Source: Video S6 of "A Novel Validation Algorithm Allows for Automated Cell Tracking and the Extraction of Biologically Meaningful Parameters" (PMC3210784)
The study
The authors film unstained cells growing in culture dishes and develop software that detects each cell, follows it from frame to frame, and checks the reliability of the resulting cell paths.

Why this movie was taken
It is position 2 of 10 positions selected by hand in one dish (data set C), filmed to compare measurements between positions. The cells are adult stem cells from the exocrine pancreas of the rat, passage 31, growing on polystyrene in medium with 10% serum at 37°C and 5% CO2. No drug or genetic treatment is described. There is a single greyscale panel from transmitted light, with no fluorescent marker; cells appear bright on a grey background. The general setup is a 4x phase-contrast objective, but the exact contrast mode of this movie is not stated. The dish was observed for about three days; the movie has 428 frames. The frame interval for this data set is not given (10 or 15 min in the paper's other rat data sets). The frames shown have no clock or scale bar; the original camera pixel was 1.6 µm, but the movie appears to be resized.

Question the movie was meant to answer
How do cell number, cell area and the covered fraction of the field behave over time at this position, and how does it compare with other positions in the dish?

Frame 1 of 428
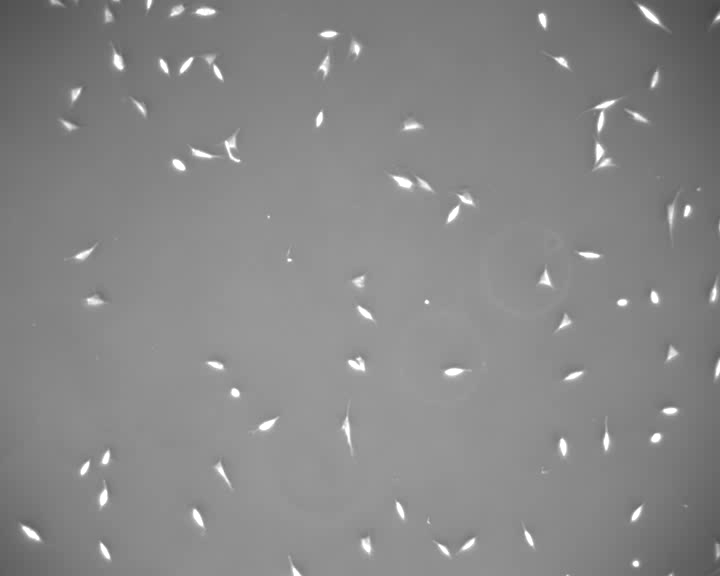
These rat pancreatic stem cells live as single, migratory cells that attach to serum proteins on the polystyrene. In adherent cells of this kind, integrin adhesions anchor the cell, actin-driven protrusions pull it forward and myosin contraction retracts its rear. Serum growth factors keep the cells cycling, and a cell normally rounds up to divide, then its two daughters respread and move apart. The movie tests how these behaviours add up over about three days: division and migration into the field raise cell number, death and emigration lower it, and spreading sets how much surface each cell covers.

At the start the population is sparse, with roughly 80 cells covering only a few percent of the surface, so most have free space and little contact to restrain them. Most are already attached and polarized, as their spindle or triangular bodies with tapering processes show. A few are compact and round; they could be entering mitosis, poorly attached or dying, and one frame cannot separate these. Several cells lie in close pairs, possibly recent sisters, though chance meetings would look the same. Contrast comes from optical thickness, so thick cell bodies stand out while thin lamellae may be missed, making the visible area probably an underestimate of true spreading.

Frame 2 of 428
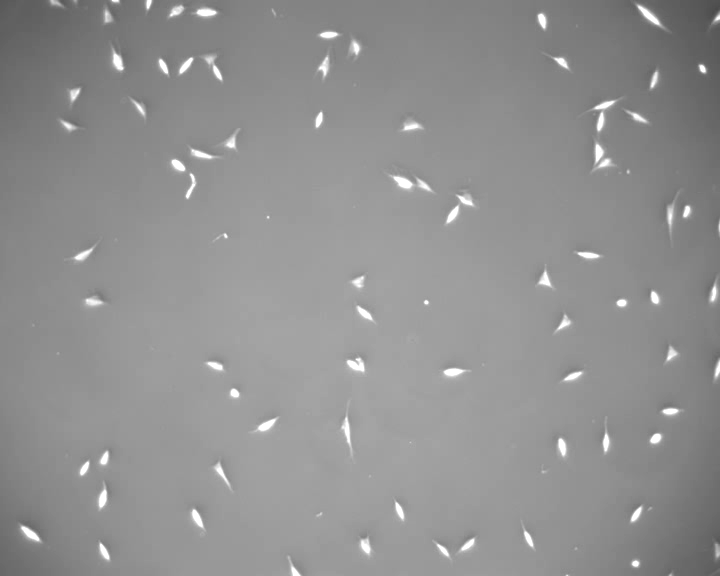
The attached cells barely change over this single interval. Almost every spindle and triangular cell keeps its place, shape and neighbours, apart from a tiny shift shared by the whole field, which is stage movement rather than migration. This suggests that their adhesions hold and that crawling is slow relative to one frame. The compact round cells stay round and single, so none has visibly divided or respread, and their state remains open.

What does move is unattached material. A thin, bent rod that lay against a triangular cell now sits about two cell lengths away, leaving that cell intact, so the rod was not one of its processes. A small tailed particle has gone even farther. Such jumps among stationary cells fit passive drift in the medium, probably of debris or cell remnants. A compact bright body newly present near the upper right edge is probably a drifting or just-settled cell, since no neighbour could have produced it by division. Such objects could briefly inflate cell counts.

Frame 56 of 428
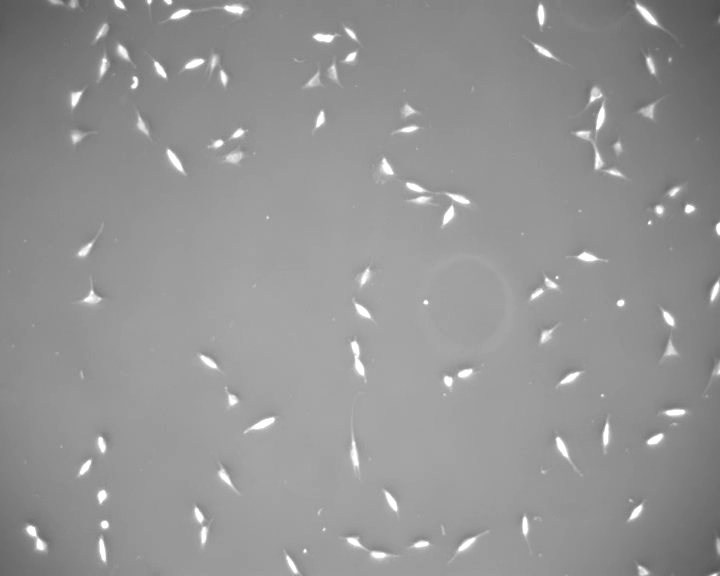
The population is now growing mainly by division, from roughly 80 to about 100 cells. In the clearest case, an isolated triangular cell kept its processes for most of the interval, pulled into a compact two-lobed body, then became two small cells that respread beside each other. A spindle cell near the lower edge likewise rounded up and gave an adjacent pair, and other new pairs stand where single cells stood. This fits mitotic rounding: the cell loosens its adhesions, its cortex stiffens, and the daughters rebuild adhesions and protrusions after cytokinesis. Divisions are scattered rather than synchronous, as expected of an asynchronous culture.

Three days over 428 frames implies about 10 min per frame, so this is roughly 9 h. One compact round cell on the right side stayed round throughout and lost about a third of its visible area, making mitosis unlikely; it is probably poorly attached or dead. Another has grown processes and spread without dividing. Most cells crawled only a few body lengths, so sisters remain close and coverage stays low.

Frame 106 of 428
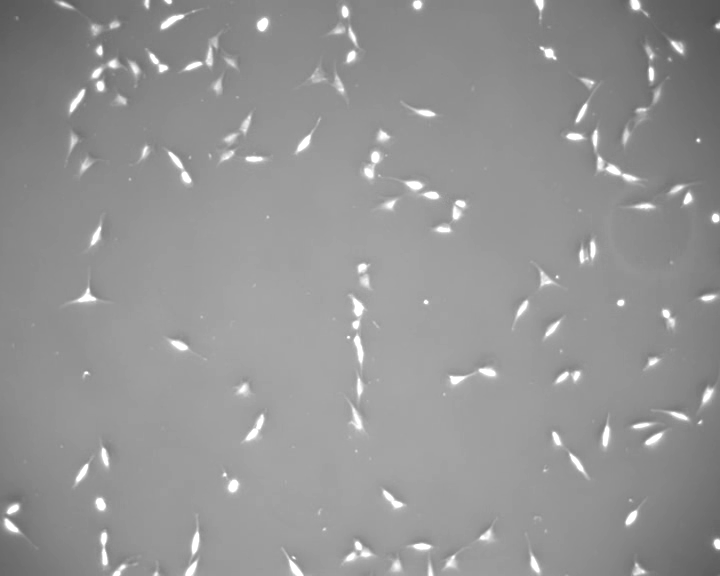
Division now drives growth faster: about 100 cells have become roughly 140 in 50 frames (about 8 h at the assumed 10 min per frame). If net migration is small, that implies doubling in a little under 20 h.

The spindle cell on the right above the persistent round cell retracted its processes and rounded up. It was two-lobed within about 80 min, yet stayed compact for several hours before two slender daughters became distinct side by side. A spindle lower on the same side went from rounded body to separate pair in about 80 min. Cells near the lower edge and in the central column also rounded and gave pairs. Because the first cell was two-lobed early, its long compact phase probably reflects daughters pressed together before respreading rather than slow mitosis.

Not every cell cycles in step: the three-armed cell at left extended its arms without dividing. The round cell on the right remains inert, supporting poor attachment or death. Because daughters stay near their birthplace, local clusters and chains thicken while large areas remain empty.

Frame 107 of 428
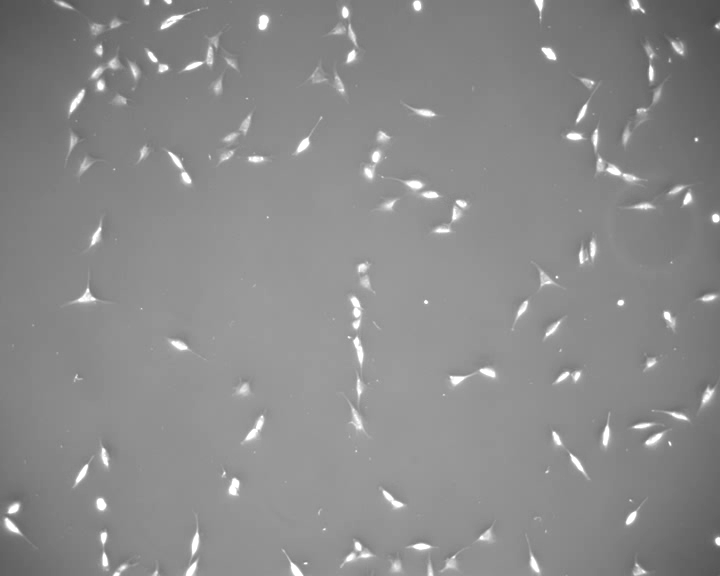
Two rounded cells reach cytokinesis within this single interval. The compact oval cell at lower left, beside a small particle, becomes two-lobed with a notch at its waist, and the round cell near the top left does the same. In dividing animal cells, chromosome separation is followed by an actomyosin ring that pinches the cortex at the equator. That step typically takes minutes, so it fits one frame (about 10 min if the assumed interval holds), whereas respreading takes longer. Neither pair has visibly respread yet, so their adhesions have probably not rebuilt.

In the central column, one angular body resolves into two compact ones above a neighbour that stays in place. That body had been a compact sphere about half an hour earlier and then enlarged, so this is probably a third division, seen as the daughters part.

Most other cells hold their shapes and positions, and the inert round cell on the right shows no furrow. Division therefore adds cells here with little immediate gain in covered area.

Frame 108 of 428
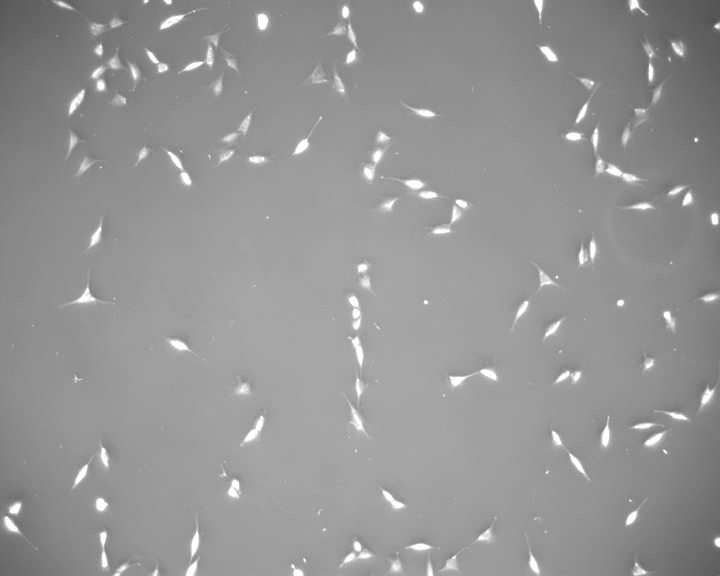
The cell at lower left beside the small particle now looks like two daughters pressed together. A clear boundary separates its lobes, as expected when the furrow has nearly closed, although a thin bridge too fine to see could still join them. The rounded cell near the top left keeps a shallower notch on one side, which fits a division axis that is tilted toward the viewer or daughters still pressed together.

The compact cell at the right edge has lengthened into a body with a faint waist, probably in anaphase or starting to furrow. At the bottom edge, a tapered cell has lost its long process and is now a short, bright body. It is probably rounding for mitosis, though the frame border hides part of it.

In the central column the two new bodies stay distinct and keep their places, as expected of freshly separated daughters. Most other cells hold position, so this interval mainly advances divisions without adding obvious coverage.

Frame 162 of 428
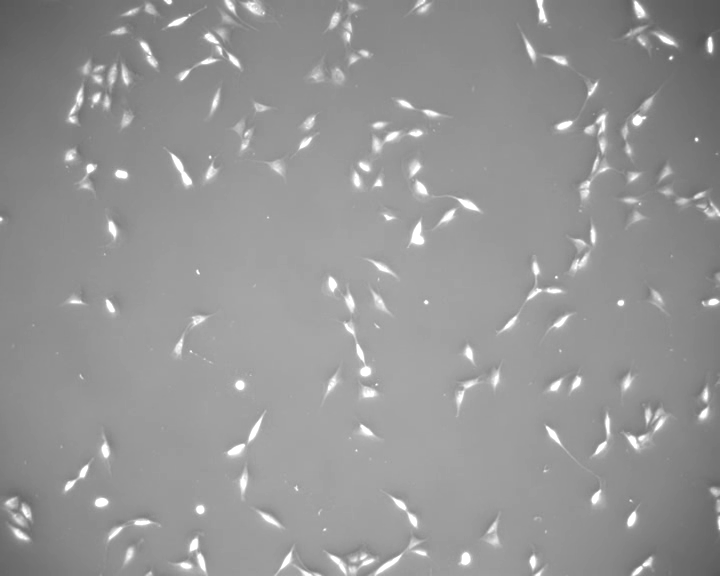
Division continues to fill the field, raising the population from roughly 140 to about 200 cells in 54 frames (about 9 h at the assumed 10 min). The three-armed cell at left, previously not dividing, kept its arms for hours, then pulled them in. Two daughters appeared within about 90 min and have since moved apart. The three-armed cell on the right also gave two slender cells, shortly after its spindle neighbour became two. Broad adhesions and long arms are therefore an interphase state that cells dismantle quickly for mitosis.

The cell I suspected of cytokinesis at lower left did divide; its daughters respread and crawled apart. Two neighbours at the lower-left edge rounded almost together and now form a cluster of about four, perhaps sisters still in step.

A flat cell left of the central column has just rounded, probably entering mitosis. The inert cell on the right remains unchanged. Clusters grow, but large gaps persist because dispersal lags division.

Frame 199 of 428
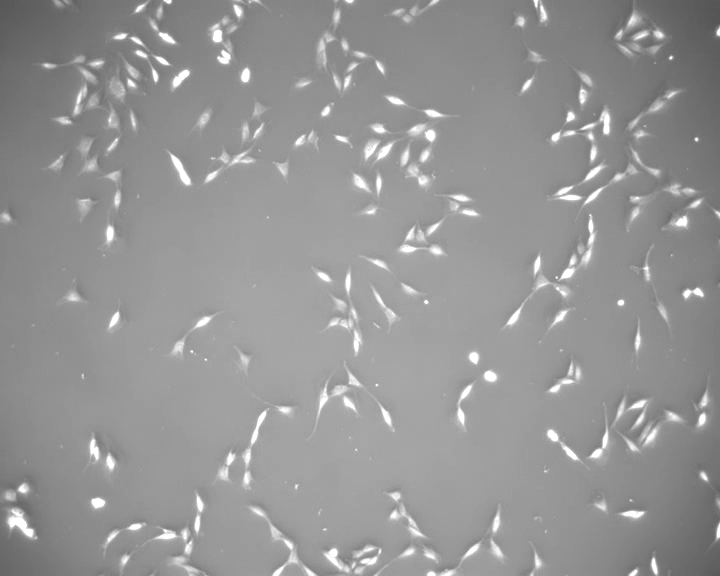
Division again drives growth, from roughly 200 to about 260 cells in 37 frames (about 6 h at the assumed 10 min). The flat cell that had just rounded was indeed in mitosis: it gave two daughters within about an hour. In the central group, a triangular cell and the spindle joined to it rounded almost together. Each left daughters that respread in place, building a tight cluster. Two spindles beside the central column instead gave daughters that elongated and moved apart, so sister dispersal varies.

Dispersal is catching up at upper left, where a compact cluster has loosened and flatter cells extend into free space, probably through ordinary crawling.

Two neighbours right of centre rounded within the last hour, probably sisters still in step and entering mitosis. By contrast, a compact oval body at lower left stayed rounded throughout, far longer than the dividing cells, suggesting mitotic arrest, poor attachment or death. The inert round cell on the right is unchanged.

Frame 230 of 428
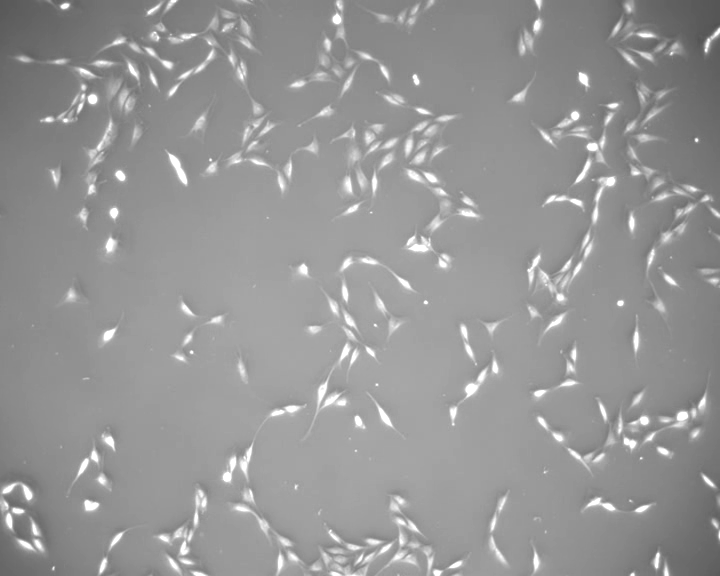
The population keeps growing by division, from roughly 260 to about 340 cells in 31 frames (about 5 h at the assumed 10 min), and more daughters now respread. The two rounded neighbours right of centre did divide, leaving slender pairs; the spindle below them later rounded and divided too. Left of the central column, two linked, tapered cells rounded within about 50 min of each other and had become four roughly 80 min after the first one rounded. Such near-synchrony suggests sisters sharing inherited cycle timing.

Near the right-hand chain, a long-armed spindle detached, shortened and gave two daughters that separated quickly, probably as each rebuilt protrusions on free surface. Elsewhere, the compact lower-left cluster opened into a ring of elongated cells, and a bright clump at the lower edge flattened into a patch, so visible coverage now rises along with cell number.

Several cells at upper left have rounded, probably for mitosis. The inert right-hand cell and the compact lower-left body still show no division, and broad gaps remain.

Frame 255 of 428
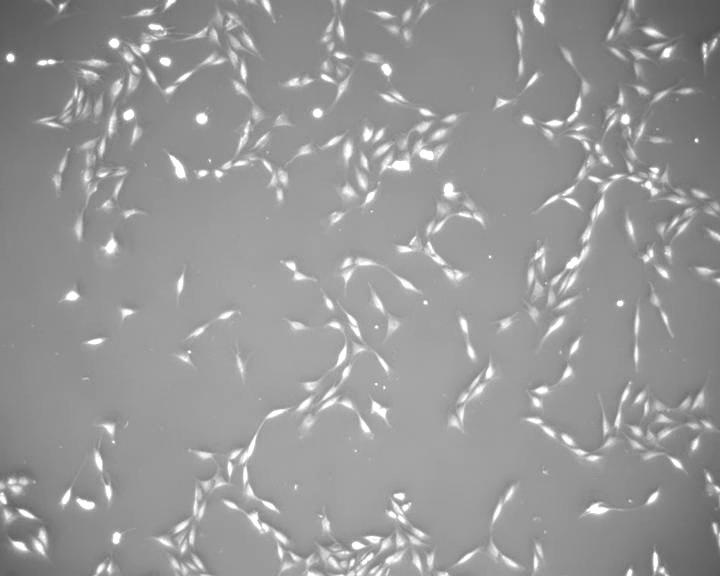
Mitosis remains the main source of growth, taking the population from roughly 340 to about 410 cells in 25 frames (about 4 h at the assumed 10 min). An isolated tapered cell left of the central column rounded, became two within about 50 min, and its daughters moved about two body lengths apart. On that open surface, new protrusions probably meet little contact to restrain them.

In contrast, two linked cells at the base of the central column rounded together, and their daughters respread in place, helping join the column to the strand below. Cells have also bridged the right-hand chain and its neighbouring network, so division plus short-range crawling is turning clusters into a mesh.

Most rounded upper-left cells have been replaced by elongated ones, supporting mitosis. The lowest of them stays thick, but it carries short processes and a thin, flat skirt, so it is attached and was probably not in mitosis. A fresh scatter there includes a flat cell that rounded within about 40 min. The inert right-hand cell and compact lower-left body still have not clearly divided, and large gaps remain.

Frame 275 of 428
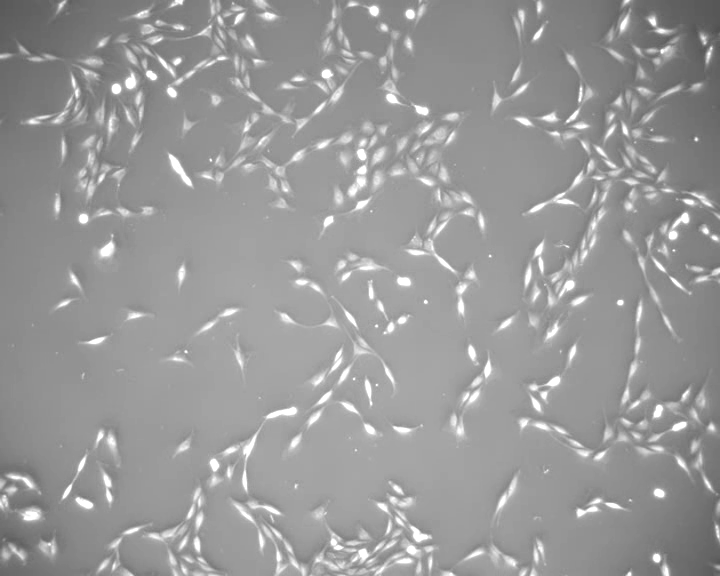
Mitosis still outpaces any visible loss, taking the population from roughly 410 to about 500 cells in 20 frames (over 3 h at the assumed 10 min). Beside the central column, a flat triangular cell rounded and became two. Its spindle neighbour went from elongated to two-lobed within about 40 min, and about 30 min later its daughters were separate and slender, so cortical stiffening and furrowing are quick even when a neighbour divides too.

Sister dispersal still varies. An isolated round cell at upper left gave daughters that flattened and crawled apart, whereas divisions in the central cluster left daughters packed among broader, more polygonal cells, probably held by contact and limited space. Cells now bridge this cluster to the ring below it, but the link from the column to the lower strand appears to have opened, so mesh connections can be temporary.

Cells beside the compact lower-left body divided while it did not, favouring a defect in that cell over poor local conditions. The inert right-hand cell is unchanged.

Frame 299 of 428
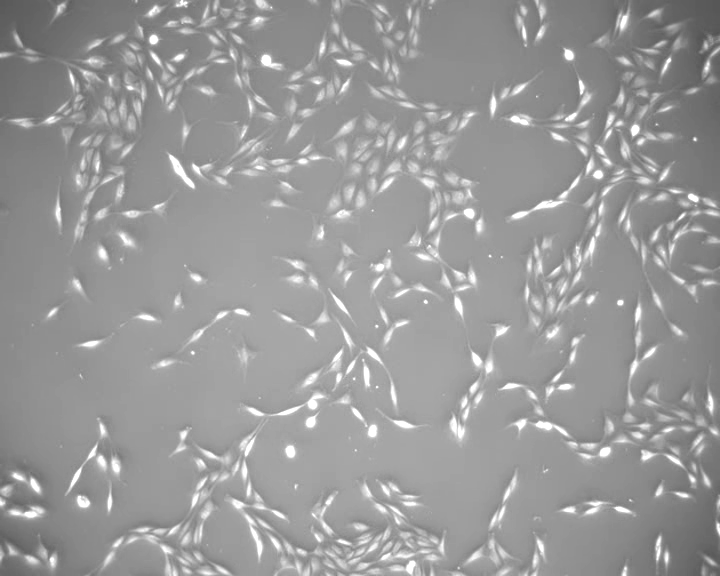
Mitosis still drives growth, with roughly 500 cells becoming about 590 in 24 frames (about 4 h at the assumed 10 min), and crowding increasingly shapes what daughters do next. In the central cluster, the rounded cells divided and respread within about 40 min into a sheet of polygonal neighbours. The rounded upper-left group likewise gave packed daughters. These cells appear less bright, probably because they are thinner, and neighbours limit their elongation and dispersal.

On the open surface, an isolated spindle rounded, became two-lobed within about 40 min more, and its daughters separated into slender crawlers. Above it, the thick cell with a thin skirt, which had gone undivided for many hours, drew in its last process, became lobed and gave two spreading cells within about 80 min. It was therefore delayed rather than dying, and its daughters are large.

The column and lower strand have regained contact, and four cells near this junction have just rounded, probably for mitosis. The compact lower-left body has become lobed and granular without clear daughters. The inert right-hand cell and a thick, bright spindle at upper left did not divide.

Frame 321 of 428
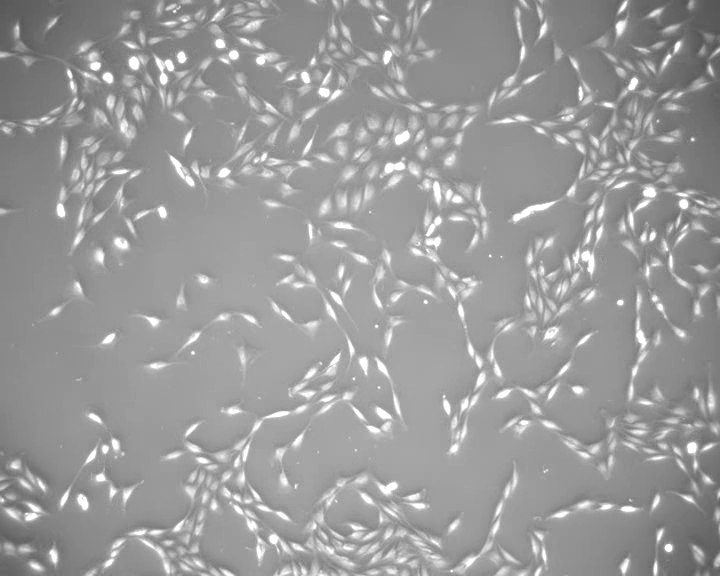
Crowding is not stopping mitosis: the population rises from roughly 590 to about 680 cells in 22 frames (under 4 h at the assumed 10 min). In the dense upper-left network, about ten cells rounded within roughly 40 min. Many probably share recent ancestors, so inherited cycle timing could explain this local burst, although a shared local cue is also possible. Cells inside the central polygonal sheet are rounding and becoming two-lobed too, so contact flattens and confines them without visibly blocking cycle entry.

In the right-hand network, a cluster of about five cells rounded, and most respread as thinner, packed cells within about 80 min. The four rounded cells below the column also divided or respread, and slender cells now make the junction a nearly continuous strand. Coverage therefore grows largely by thickening and joining the mesh, while the large left-hand gap persists.

The thick upper-left spindle now shows internal boundaries between short bodies, so it is probably a bundle of several adhering cells rather than one. The inert right-hand cell and compact lower-left body still show no division.

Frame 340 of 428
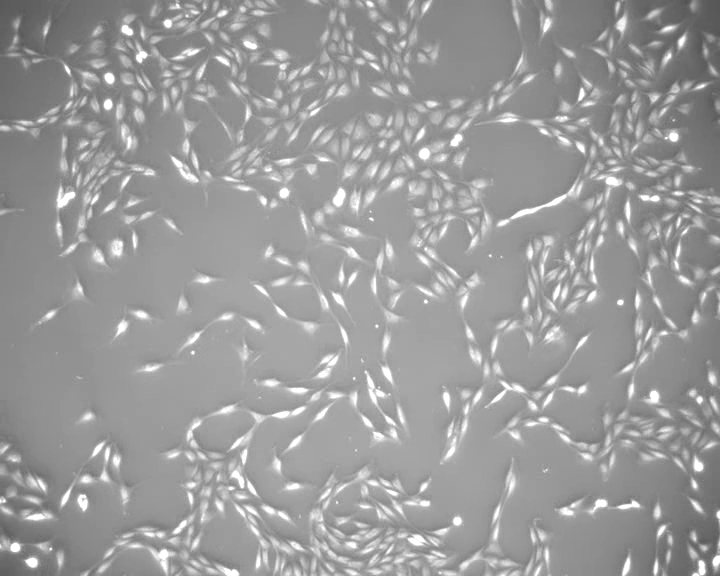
Mitosis keeps adding cells, from roughly 680 to about 820 in 19 frames (about 3 h at the assumed 10 min). The upper-left burst was indeed mitotic: within about an hour most rounded cells were replaced by paired or flatter cells. Just below, a second group rounded and became slender neighbours within about 30 min, so local bursts recur, possibly because relatives share cycle timing.

The central sheet shows what crowding does. Its two-lobed cells respread, and bright cells in the ring below flattened into a polygonal patch that extends the sheet. New rounded cells at its margins show that cycling continues. Slender cells also partly fill the lower ring, and a bridge closes a loop in the lower strand.

The large left-hand gap persists; two isolated cells there crawled into contact without dividing. The inert right-hand cell and compact lower-left body remain undivided. The upper-left bundle stays thick and bright, with the short bodies inside it more distinct.

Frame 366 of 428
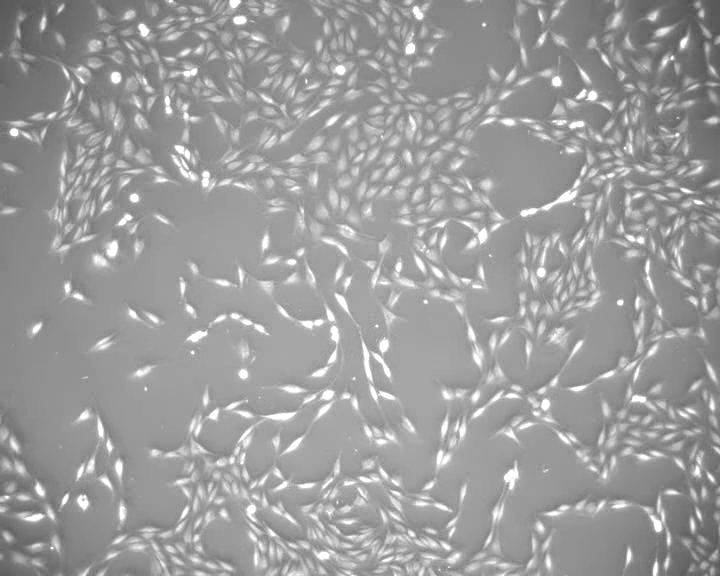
Mitosis still drives growth, from roughly 820 to about 1000 cells in 26 frames (about 4 h at the assumed 10 min). The central sheet passed through a run of divisions: several rounded or two-lobed cells were present at a time, and the last ones respread within about 50 min. The sheet now holds almost no rounded cells. Its related cells may simply have finished dividing together; contact-induced cycle arrest is possible, but too early to claim.

The added cells tightened the sheet and pushed its margin into the notch below. The thick right-hand strand reached the sheet, enclosing a cell-free gap, and the short chain at lower right lengthened into an arch joining its neighbours.

The large left-hand gap persists despite divisions there. Its two touching cells rounded in turn, and at least one gave a slender pair; an isolated cell above them also divided. The thick upper-left bundle now resolves into several short bodies, confirming that it is more than one cell. The inert right-hand cell and compact lower-left body remain undivided.

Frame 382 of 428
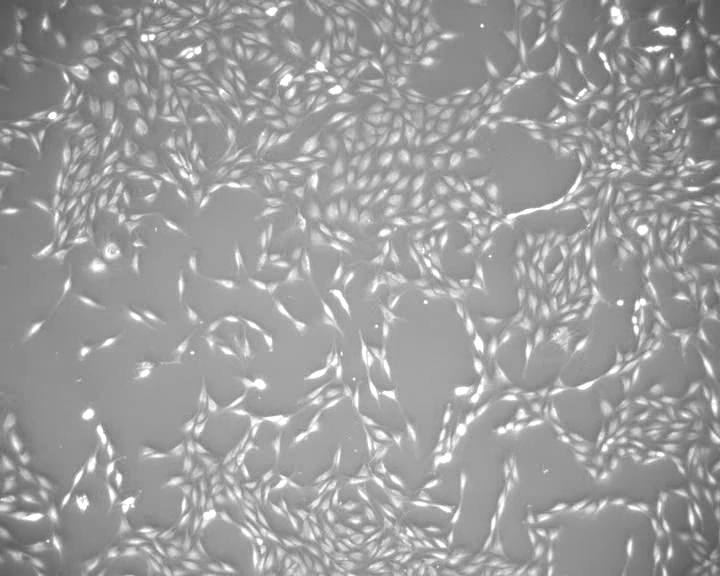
Mitosis still drives growth, from roughly 1000 to about 1100 cells in 16 frames (about 2.7 h at the assumed 10 min), while the central sheet's interior stays nearly free of rounded cells. The cycle has not stopped around it: two cells on its left margin rounded and respread within about 30 min, and a flat cell on its lower edge rounded and gave two daughters. This lull therefore still fits locally synchronous cycling as well as crowding-slowed cycling.

At lower right, several packed cells rounded together and mostly flattened again within about 30 min, another local burst. Left of the column, an open-surface spindle rounded and became two just as quickly. The strand bordering the enclosed gap changed from beaded bodies to a smooth, thin arc, probably respread cells stretched between the two networks.

Below the upper-left network, a large bright cell, probably one daughter of the delayed cell there, flattened into a granular ring with a small bead at its edge. It shows no daughters, so this could be a big cell spreading or an early sign of degeneration. A rounded cell within that network never divided, and the inert right-hand cell is unchanged.

